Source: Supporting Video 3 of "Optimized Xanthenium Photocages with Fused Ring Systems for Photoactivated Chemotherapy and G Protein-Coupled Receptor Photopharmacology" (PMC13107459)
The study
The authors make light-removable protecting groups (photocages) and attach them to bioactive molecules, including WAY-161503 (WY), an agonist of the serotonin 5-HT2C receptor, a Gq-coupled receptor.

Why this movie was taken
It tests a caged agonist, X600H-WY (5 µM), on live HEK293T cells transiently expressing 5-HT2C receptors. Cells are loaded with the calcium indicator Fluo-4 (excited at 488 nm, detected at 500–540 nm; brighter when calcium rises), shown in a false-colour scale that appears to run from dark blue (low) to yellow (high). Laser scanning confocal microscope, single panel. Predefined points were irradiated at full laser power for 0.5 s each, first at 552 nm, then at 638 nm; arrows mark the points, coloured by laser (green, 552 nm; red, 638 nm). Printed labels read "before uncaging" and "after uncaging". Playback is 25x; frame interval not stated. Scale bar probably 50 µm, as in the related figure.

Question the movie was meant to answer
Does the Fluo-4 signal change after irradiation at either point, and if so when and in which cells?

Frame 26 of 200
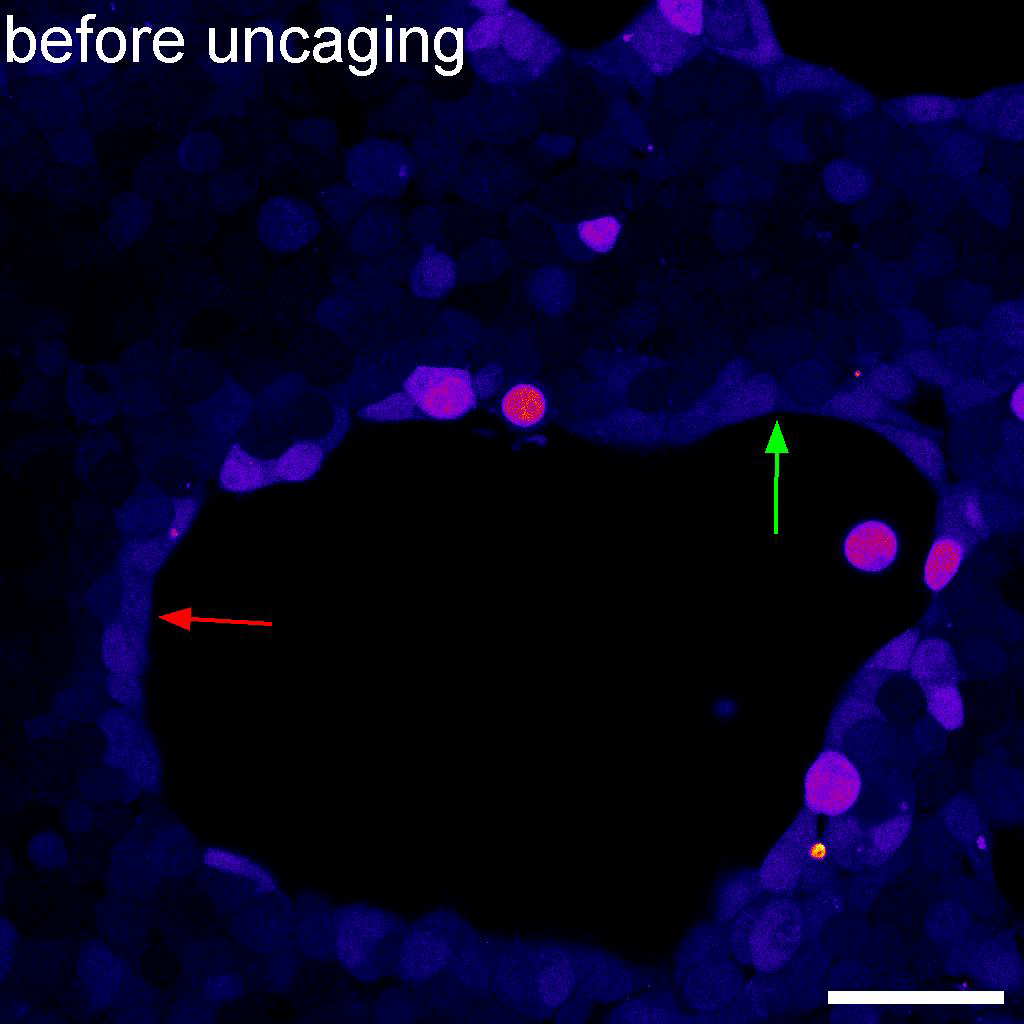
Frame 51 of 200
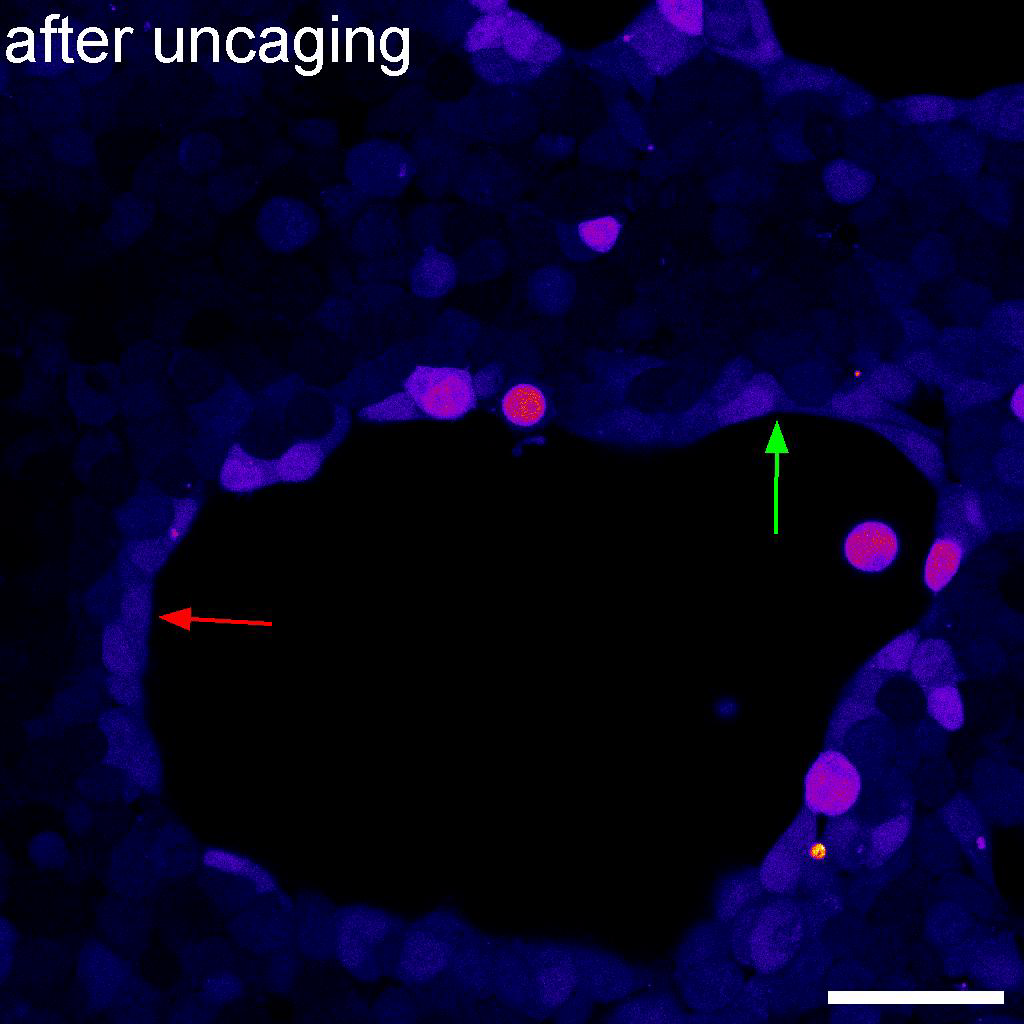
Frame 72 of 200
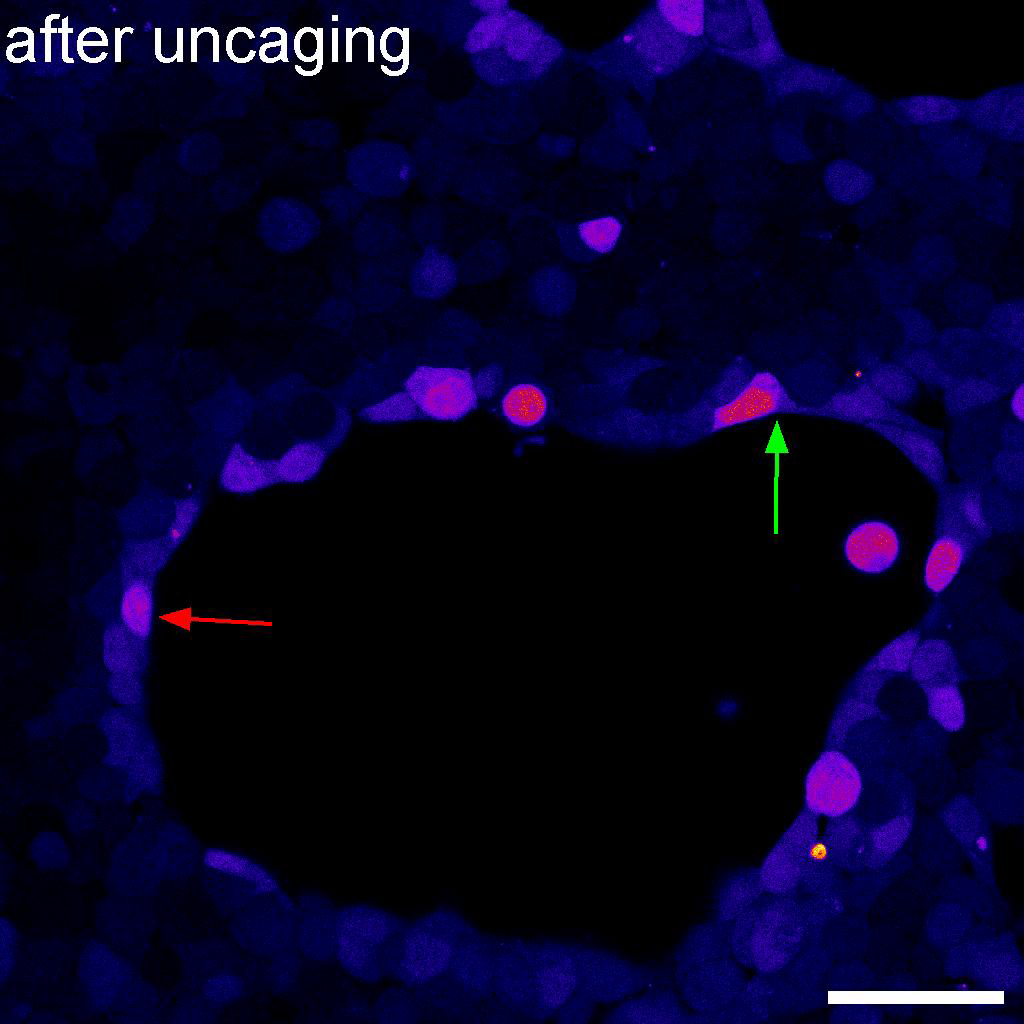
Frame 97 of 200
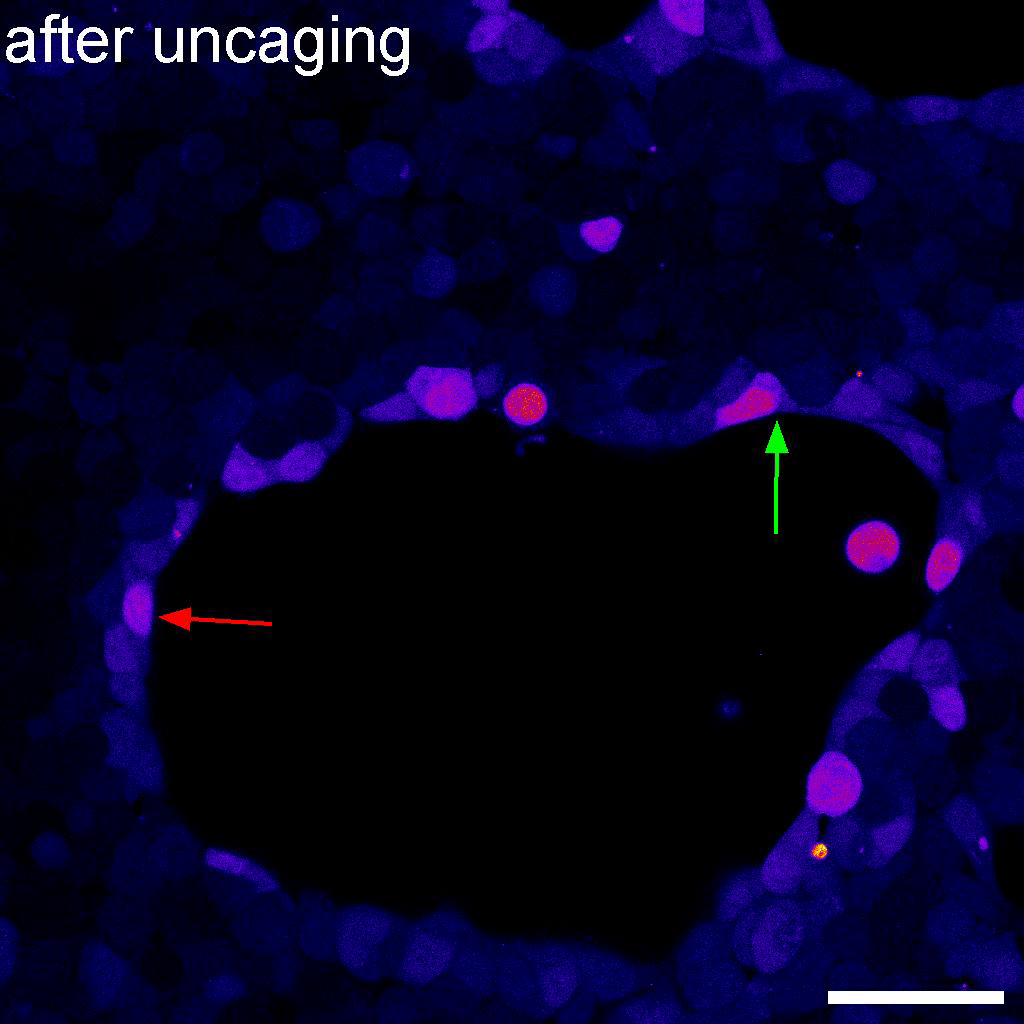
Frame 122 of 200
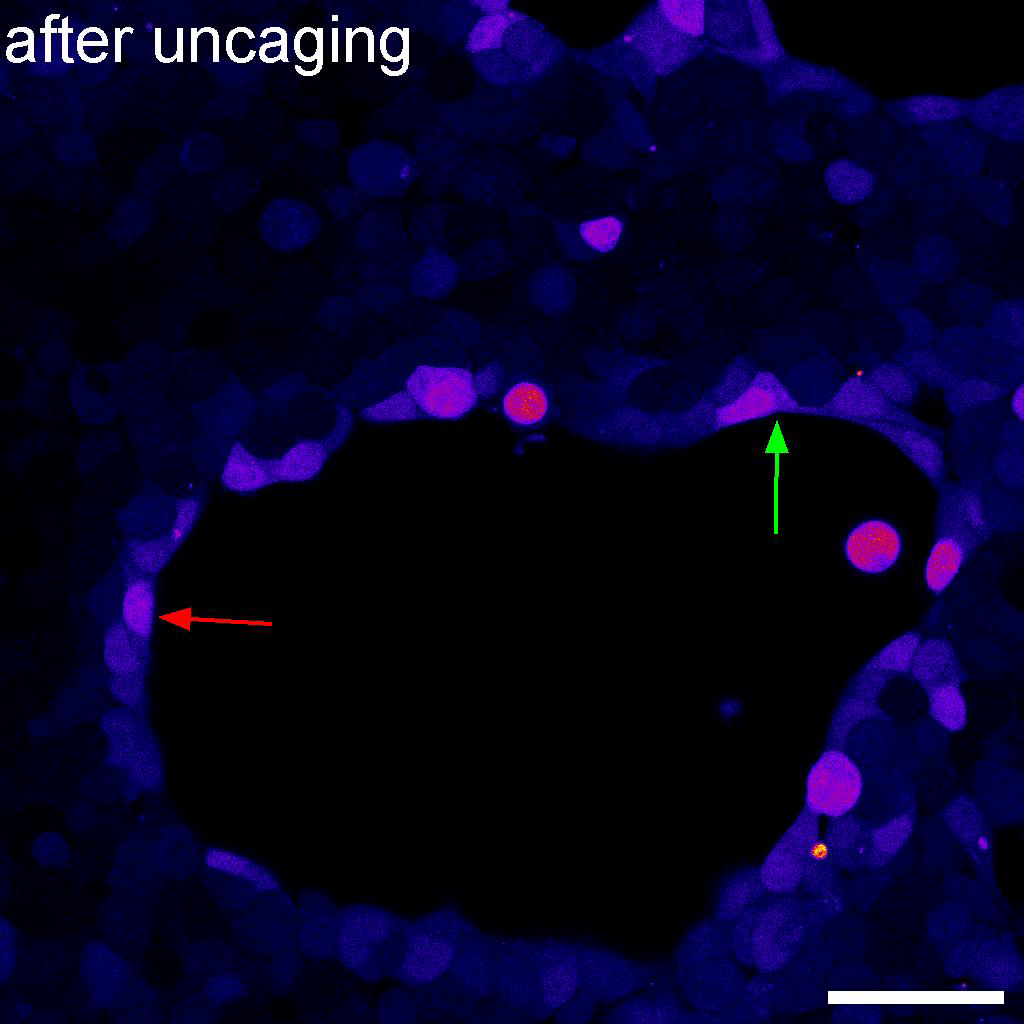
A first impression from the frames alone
Both chosen cells respond strongly, while their contacting neighbours barely respond. Frames: Fluo-4 rises about fourfold and threefold in the two target cells. Most adjoining cells only drift, the best early neighbour gains about a fifth, and no front appears. Established: freed WY should diffuse, and another caged WY recruited cells within about 100 µm (PMC10557072). Inference: two hits out of two suggests either common receptor expression or targets picked as expressing cells. If expression is common, silent neighbours are surprising unless the dose is very local. Other routes would also confine the response: cage accumulated and cleaved inside the target cell, or direct photodamage or photosensitisation by the dye-like cage. The confinement is therefore a real constraint on mechanism.

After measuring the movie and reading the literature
Light-released drug mainly activates the targeted cells
In this movie, half-second light pulses beside two cells raised calcium three- to four-fold in both while none of eight neighbouring cells rose by more than a quarter in the first 20 seconds, but some neighbours rose weakly or late and other movies show several nearby cells joining in, so the confinement is partial and its cause is untested.

The mechanism cannot be tested with what is supplied: no receptor map, antagonist or receptor-negative cell with compound is reported, and no control movie is available. What can be tested is the pattern.

In this movie 2 of 2 targeted cells respond strongly: +297% at frame 72 beside the 552 nm point and +228% at frame 85 beside the 638 nm point. At frames 67-76, 0 of 8 measured neighbours reach +50%; the largest is +23%. No saturation or meaningful drift explains this. The first reader's observation therefore stands for the early window.

It is not complete silence. Against 533 similarly bright discs far from the points, two green-point neighbours exceed every control early, and three of four red-point neighbours reach +44 to +66% by the end, at or above the control 99th percentile. The controls are not matched for position at the sheet edge, and light alone gave one cell about +25-30% in Fig. S60, so I call these weak or late rises suggestive.

The interpretation is only partly supported. Confinement would constrain mechanism if it were general. It is not. In 2 of 3 other movies more cells join. In si_003 a touching cell and one about 44 um from the target rise roughly 7 s after it, with a flat cell between. In si_006 4 of 5 measured cells near the green point exceed +50%, and the responding area fades from 28% within 30 um to none beyond 45 um. A short, local dose meeting cells of unequal sensitivity fits most of this, and I put it at about 65%.

Some measurements cut against that reading. The nearest cell in si_006 waits about 20 frames and then becomes the brightest, which neither absent receptor nor distance predicts. One cell about 108 um from the green point in si_004 rises strongly, although it was already creeping up. The si_003 skipped-cell case rests on one cell against a background of 2.4% of tiles. Cleavage of cell-held cage and dye photosensitisation stay open.

The paper reports localised spikes near the point and none in distant cells and shows it in Fig. 7 and Figs S57-S60. Non-responding proximal cells among its traces mean that two hits here do not establish common expression. The nearest other paper opened, PMC10557072, saw responses only within about 100 um, an outer limit that silent neighbours do not contradict. What remains is a neighbour count and a missing control: a sound but ordinary result.

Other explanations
1. Cage held in or on the target cell and cleaved there (about 12%). For: early confinement in the main movie; cationic dye cage. Against: extra cells responding seconds later in si_003 and si_006. Not tested.

2. Photosensitised calcium rise caused by the dye (about 12%). For: the authors suspect low photodynamic activity of X590-PP in viability assays; singlet oxygen activates CCK1R (abstracts only). Against: nearest cell in si_006 is not first to respond. Not tested: no antagonist or receptor-negative control with compound.

3. Cell-to-cell relay (calcium, IP3 or released messenger) behind the late neighbour rise (about 7%). For: delayed weak rises next to red target. Against: no front; a cell between responders stays flat in si_003. Not tested.

4. Laser alone (about 2%). Against: Fig. S60, 5 experiments. It does show about +10% on average after 552 nm and about +25-30% in one cell, so light could account for the two +23% green neighbours although not for the targets.

5. Display, drift or splice artefact (about 1%) for the target responses. Against: checks. Focus drift or light bleed may contribute to the small neighbour changes.

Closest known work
PMC13107459 (source, opened): same experiment and the same localised response; contacting neighbours not quantified.

PMC10557072 (opened), the nearest other paper: same agonist and 5-HT2C in HEK293T cells, BODIPY cage, focal laser; responses seen only within about 100 um. Differs: 488 nm, receptor-GFP fusion, jRCaMP1a, circular areas. That is an outer limit, not a statement that all cells inside respond, so silent neighbours do not contradict it.

PMC5953346, PMC12733227, PMC7601527 (abstracts only): singlet oxygen activates CCK1R, not shown for 5-HT2C.

Left as new: only a neighbour count (0 of 8 above +50% early) with a weak late rise; no new mechanism.

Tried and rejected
Saturation, stage drift and splice: rejected for the targets. An early expanding front: not seen, medians +4% and +1% at 25-40 um. 'Neighbours only drift': rejected for 2 of 8 early and 3 of 8 late by comparison with 533 control discs, with the caveat on edge position. One-cell confinement as a rule: rejected by si_003 and si_006. 'Nearest cell silent because it lacks receptor' in si_006: rejected, it responds late. A late distance gradient at the red point: ROIs suggest it, but the 25-40 um tile median is -1%, so not claimed. Runs 24 and 31 failed in part and were redone (26, 35). Searches 22, 29, 34, 36 found no closer paper.

